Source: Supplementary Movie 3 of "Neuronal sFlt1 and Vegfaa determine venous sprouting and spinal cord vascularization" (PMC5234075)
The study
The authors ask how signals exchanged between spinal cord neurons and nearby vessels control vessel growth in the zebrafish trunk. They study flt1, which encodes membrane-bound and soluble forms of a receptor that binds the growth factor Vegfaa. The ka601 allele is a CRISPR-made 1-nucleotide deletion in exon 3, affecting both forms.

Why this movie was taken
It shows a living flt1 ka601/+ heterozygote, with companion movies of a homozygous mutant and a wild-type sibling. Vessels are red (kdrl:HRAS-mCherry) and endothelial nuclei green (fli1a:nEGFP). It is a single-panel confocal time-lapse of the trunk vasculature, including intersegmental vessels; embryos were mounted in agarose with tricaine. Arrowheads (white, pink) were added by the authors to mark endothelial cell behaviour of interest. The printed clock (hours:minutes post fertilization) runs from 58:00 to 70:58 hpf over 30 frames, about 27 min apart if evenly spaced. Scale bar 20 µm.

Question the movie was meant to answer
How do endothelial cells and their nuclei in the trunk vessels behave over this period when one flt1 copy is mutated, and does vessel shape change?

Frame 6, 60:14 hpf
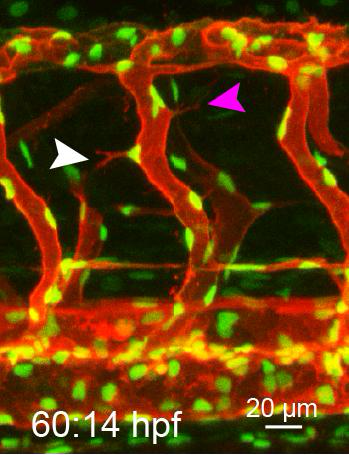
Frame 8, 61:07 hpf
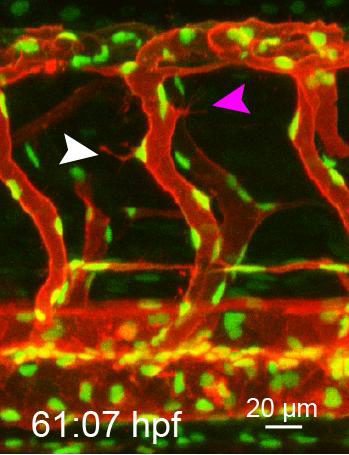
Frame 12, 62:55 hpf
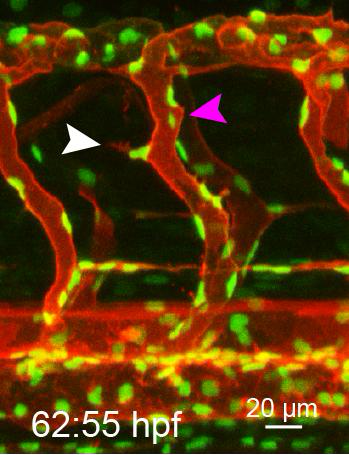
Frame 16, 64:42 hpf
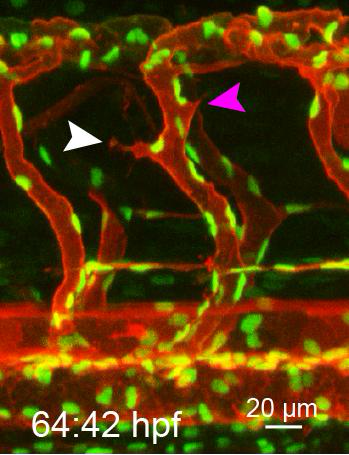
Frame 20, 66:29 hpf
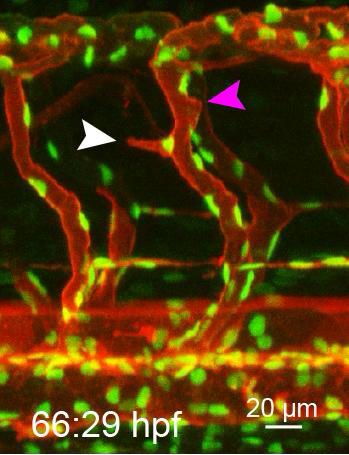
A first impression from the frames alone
The nucleus leaves the vessel wall on a neck and returns. The nucleus turns perpendicular to the wall at 62:55, sits about 8 µm outside on a narrow neck at 64:15, and is back near the wall 27 minutes later while the tip falls back by a similar amount. Nucleus and tip retreating together suggests elastic recoil of a cell still tethered at its rear, rather than independent tip retraction. Nuclear exit might thus be a reversible checkpoint before a sprout becomes permanent. A smaller excursion at 66:03 repeats the pattern. The excursion is seen; tether and checkpoint are inferred.

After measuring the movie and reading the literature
A sprouting cell's nucleus goes out and back
In one zebrafish vessel sprout the cell's nucleus moved about 8 µm out of the vessel and fell back within 27 minutes as the sprout tip also drew in, but the sprout then lasted about four more hours, so the return did not by itself mark the sprout's failure.

What was seen. In one heterozygous embryo, one nucleus at a hyperactive spot turned outward at 62:55, lay 7-8 µm outside the vessel wall from 63:22 to 64:15, and was within 1 µm of it at 64:42. Twenty-seven ways of drawing the wall agree. Drift was about 2 px per frame against a 16 px move. A second excursion of 4.8 µm at 66:03 lasts one frame and is less certain. At its farthest the nucleus carries a thin tail to the wall, so the 'neck' is at least partly nuclear signal.

What fits the first reader. The tip fell at both nuclear returns (2 of 2), by 4.4 and 8.9 µm at one threshold and 3.8 and 3.9 at another. Over 14 frame-to-frame steps the two movements correlate (r 0.72, p 0.004), though at the higher tip threshold this weakens (r 0.50, p 0.066). Nucleus and tip going out and back together is therefore partly supported.

What does not. The first return was accompanied by swelling of the stalk, from 3.3 to 5.6 µm wide, and the tip regained its length within about three frames. The sprout lasted about four more hours. In the one homozygous sprout followed, the nucleus stepped back 5.4 µm and the sprout still connected, although that step came after tip contact and its wall reference is poor. With one sprout per outcome, a checkpoint is unsupported. Elastic tether and tension were not tested and cannot be at 27-minute sampling without junction or force markers.

What went against me. I had argued that return is a step of stalk thickening. Thickening accompanied 2 of 3 returns; the second heterozygous return showed none. Width steps did not correlate with nuclear steps (r -0.46 and 0.18), and the one strong brightness correlation (-0.92) is dominated by a single step and absent farther out. I keep it only as a possibility.

Place in the literature. The source paper shows nuclei arriving at initiation points and sprouts that retract; I found no exit-and-return in the figures and passages examined. Zebrafish brain tip cells with undirected phases and endothelial U-turns in vitro make back-and-forth movement a known kind. The wild-type movie had no sprout, so it tests absence only.

Verdict: a real, well-measured excursion, probably ordinary tip-cell indecision. Faster imaging of several sprouts per genotype would show whether nucleus or tip turns first.

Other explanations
1. Passive elastic recoil of a rear-tethered cell (first reader), about 20%. For: nucleus and tip fall together 2 of 2 times; tail to the wall. Against: at the first return the stalk swelled and the tip recovered. Needs 1-2 min imaging and laser cutting; cannot be run here.
2. Nuclear return as a step of stalk thickening (my first reading, narrowed), about 15%. For: thickening with the first heterozygous return and with the one homozygous back-step. Against: no thickening at the second heterozygous return; so 2 of 3 returns. Width steps do not correlate with nuclear steps (r -0.46, p 0.18 at 12-16 µm; r 0.18, p 0.61 at 16-20 µm). Peak red at 12-16 µm does (r -0.92, p 0.002; Spearman -0.65), but one large step dominates it, and the same measure fails at 16-20 µm (r -0.19). Lumen is not shown: the two-rim profile is near noise.
3. Reversible checkpoint before a permanent sprout, about 5%. For: this sprout did fail with its nucleus at the wall. Against: failure came about 4 h after the last excursion; the one homozygous sprout that stepped back succeeded. One sprout per outcome.
4. Second cell process displacing the nucleus, about 3%: no second nucleus enters; no junction marker.
5. Projection, drift or mitosis, about 2%.

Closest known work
Nearest opened: PMC5234075 (source): nuclear positioning before initiation, and retracting sprouts, same vessel and transgenes; it does not describe exit and return.
PMC12702683 (passages): zebrafish brain tip cells extend and retract without direction before a directional phase, with tip nucleus and protrusion tracked; same kind of behaviour, but return to the parent wall was not described in the passages.
PMC6594931 (passages): endothelial U-turns to the sprout base with nuclei tracked, in vitro, multicellular sprouts.
PMC4720519 (passages): trunk cells losing calcium oscillations retract their sprouts; nuclei tracked for signal reading.
PMC4610218 (passages): lumen retraction and rounding in dividing sprout cells; our nucleus shows no division.
PMC10059686 (passages): SUN1 loss causes sprout retraction. PMC5123865 (passages): venous over-sprouting after sflt1 loss.
PMC8380458: abstract only.
Left as new: a measured out-and-back nuclear excursion in a single ectopic venous sprout, and survival of that sprout for about 4 h afterwards.

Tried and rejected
My first submission favoured nuclear return as a stalk-thickening step at 60%. Checking the second return showed no thickening there and a falling tip, so I withdrew it as the main reading. Connected-component tip detection failed (image edge). Nuclear area change between frames 15 and 16 was not used (projection). Two-rim stalk profile rejected as lumen proof. In the homozygote, frame 8 stalk brightness (probable arrowhead) and frame 16 drift (-8.4 px) were not used.

